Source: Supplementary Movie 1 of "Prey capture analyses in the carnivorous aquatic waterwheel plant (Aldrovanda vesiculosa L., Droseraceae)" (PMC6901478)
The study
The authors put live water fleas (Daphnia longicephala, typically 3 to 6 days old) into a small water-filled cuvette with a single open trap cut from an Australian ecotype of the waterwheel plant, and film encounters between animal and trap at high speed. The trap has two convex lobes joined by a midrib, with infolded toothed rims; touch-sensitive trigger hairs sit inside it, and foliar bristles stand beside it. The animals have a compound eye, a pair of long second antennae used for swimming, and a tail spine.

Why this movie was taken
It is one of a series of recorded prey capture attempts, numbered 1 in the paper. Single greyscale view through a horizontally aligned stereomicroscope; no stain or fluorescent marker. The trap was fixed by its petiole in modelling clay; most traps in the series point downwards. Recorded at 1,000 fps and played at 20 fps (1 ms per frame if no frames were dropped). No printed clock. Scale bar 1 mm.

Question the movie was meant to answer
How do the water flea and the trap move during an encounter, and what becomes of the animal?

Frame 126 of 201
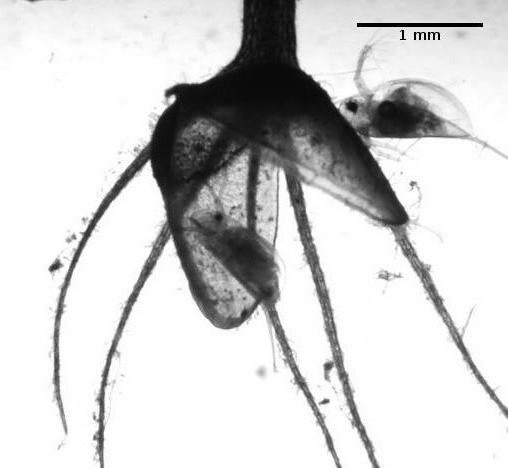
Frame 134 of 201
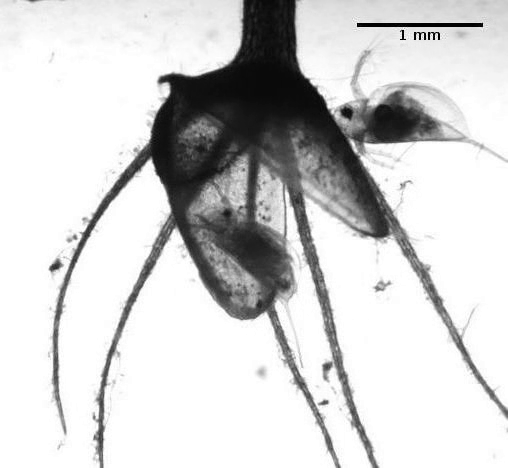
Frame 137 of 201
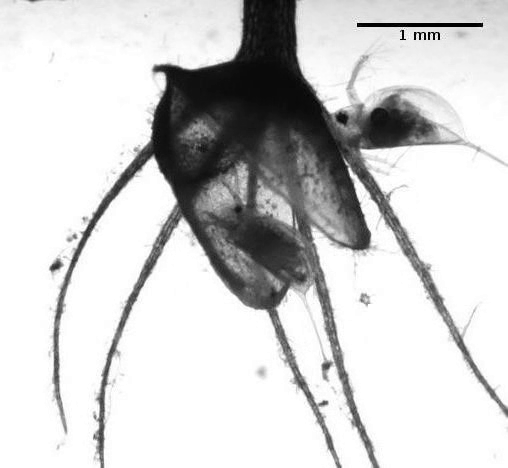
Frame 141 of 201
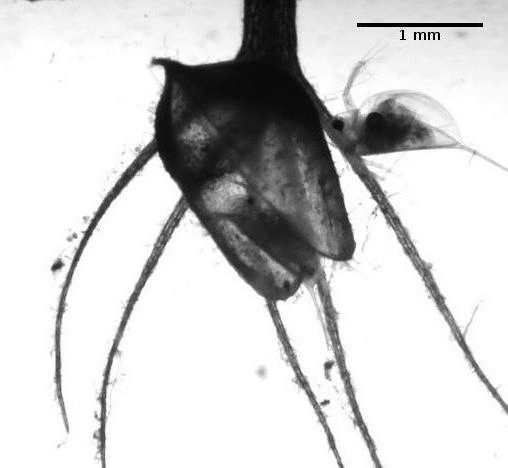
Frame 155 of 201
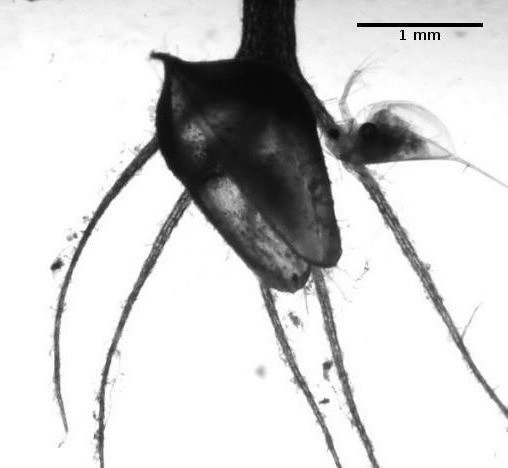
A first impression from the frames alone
Prey shoots deeper into the trap while the lobes are braking. Seen: the eye is covered by about frame 143. By frames 149-155 the dark body edge and the tail spine retreat from the tips toward the midrib, several times faster than the slowing lobes. Inference: the head already points toward the midrib, so an ordinary forward antennal stroke would carry the animal further in and pull its rear and spine clear of the closing rims. The prey's own locomotion would then help complete its capture. Squeezing by the tapered rims could give the same direction of movement.

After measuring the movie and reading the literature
Trapped water flea slides further into trap
As a waterwheel trap finishes snapping shut, a water flea that entered head-first suddenly slides about 0.3 mm deeper, much faster than the braking lobes; three of four such animals that could be followed did this, and in two the movement came in pulses like swimming strokes, although no stroke was seen directly.

A water flea that has swum head-first into a waterwheel trap ends up wholly inside. Does the snap alone put it there? The tests that would decide (dead or anaesthetised prey, a second view) are not in these movies, and no stroke is seen directly, so the cause stays an inference.

The first reader's observation holds. In Movie 1 the tail spine still sticks out at frame 144. It then slides inward about 0.30 mm over frames 146-156, about 30 mm/s, while the right lobe moves 0.8 px/frame and the left 0.4 px/frame or less. The dark body moves with it. The lobes had already braked: image motion peaks at 136-137, with a small separate hump at 146-148. Debris outside the mouth drifts sideways and slightly outward, not in.

Among head-inward prey that could be followed, 3 of 4 made such a run (Movies 1-3). Movie 6 did not; its rear was pinned by the rims. Movies 4 and 8 could not test it. In 2 of 4 the motion came in pulses. In Movie 2 the spine is still (110-118), runs (118-128), is still (132-142) and runs again, while the lobe edge creeps slowly. In Movie 1 the body takes a second step at 190-198, seen clearly on one measuring line only. Steady squeezing would not pause and restart; stick-slip friction might.

Two more points favour swimming in Movie 1: the spine barely moves at 143-145 while the lobes still close, and the run's speed is like the animal's own entry, about 24-33 mm/s. A bar swinging at 142-150 may be an antenna or the head edge.

Against: Movie 6 shows no run; Movie 3's single run overlaps late closure; Movie 2's first retreat follows the lobes; and the run needs only about three times the combined lobe speed, which a tapered body squeezed by the rims could supply.

The source paper plots the net displacement (Figs 2 and 4, PCA 01) but marks no stroke after triggering there. Its text says prey moved 'only very little actively' during closure and describes pushing deeper only for PCA 7, as passive. The bladderwort study reports suction and motionless prey afterwards. Limited searches found no report of prey swimming deeper into a snap trap.

My view: the inward run is real; own strokes are its likeliest main cause in Movies 1 and 2 (about 65%). That it helps capture is untested, since jammed prey also ended up inside within minutes.

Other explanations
(a) Passive squeezing or slipping past the rims on the tapered rear, about 30%. FOR: gain needed is only about 3; PCA 7 prey was pushed deeper by the lobes; Movie 3's single run overlaps late closure; Movie 2's first retreat follows the lobes. AGAINST: smooth squeezing gives no still periods and restarts under steadily creeping lobes (Movie 2). Stick-slip friction could imitate the pulses and is not excluded. (b) Water carried inward, about 3%. AGAINST: a closing trap loses volume; debris outside did not move in; flow inside the trap was not measured. (c) Projection or a bending spine, about 2%. AGAINST: body edge and spine shift together. A mixture of strokes and squeezing is quite possible.

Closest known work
PMC6901478 (source, opened), the nearest: plots the net displacement, describes passive pushing of clamped prey deeper in PCA 7 and antennal strokes that free prey in PCA 12. Left as new: the timing (an inward run faster than the braking lobes) and its pulses in PCAs 1 and 2. PMC5431978 (Utricularia and Ceriodaphnia, passages opened): same method, similar prey; suction carries the animal in and it is motionless afterwards. PMC7671111 (Aldrovanda prey spectra), PMC9478607 and PMC4902084 (Dionaea traps): search hits only, not opened.

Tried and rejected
The component-labelling tip search failed. Automatic tip tracking failed where debris overlapped (about 151-155, Movie 1) and where a bristle crossed the spine (Movie 2 after 126; Movie 3); those points are read from enlarged images. The eye tracker was wrong before about frame 17 and those values are not used. Direct proof of an antennal backstroke failed. The second body-edge line in Movie 1 was noisy and lost after 166. Movie 8 could not be used because the prey is hidden. Tests that could not be run: passive prey, second view, flow inside the trap, head-outward prey (Movie 5 not opened; opening limit used).

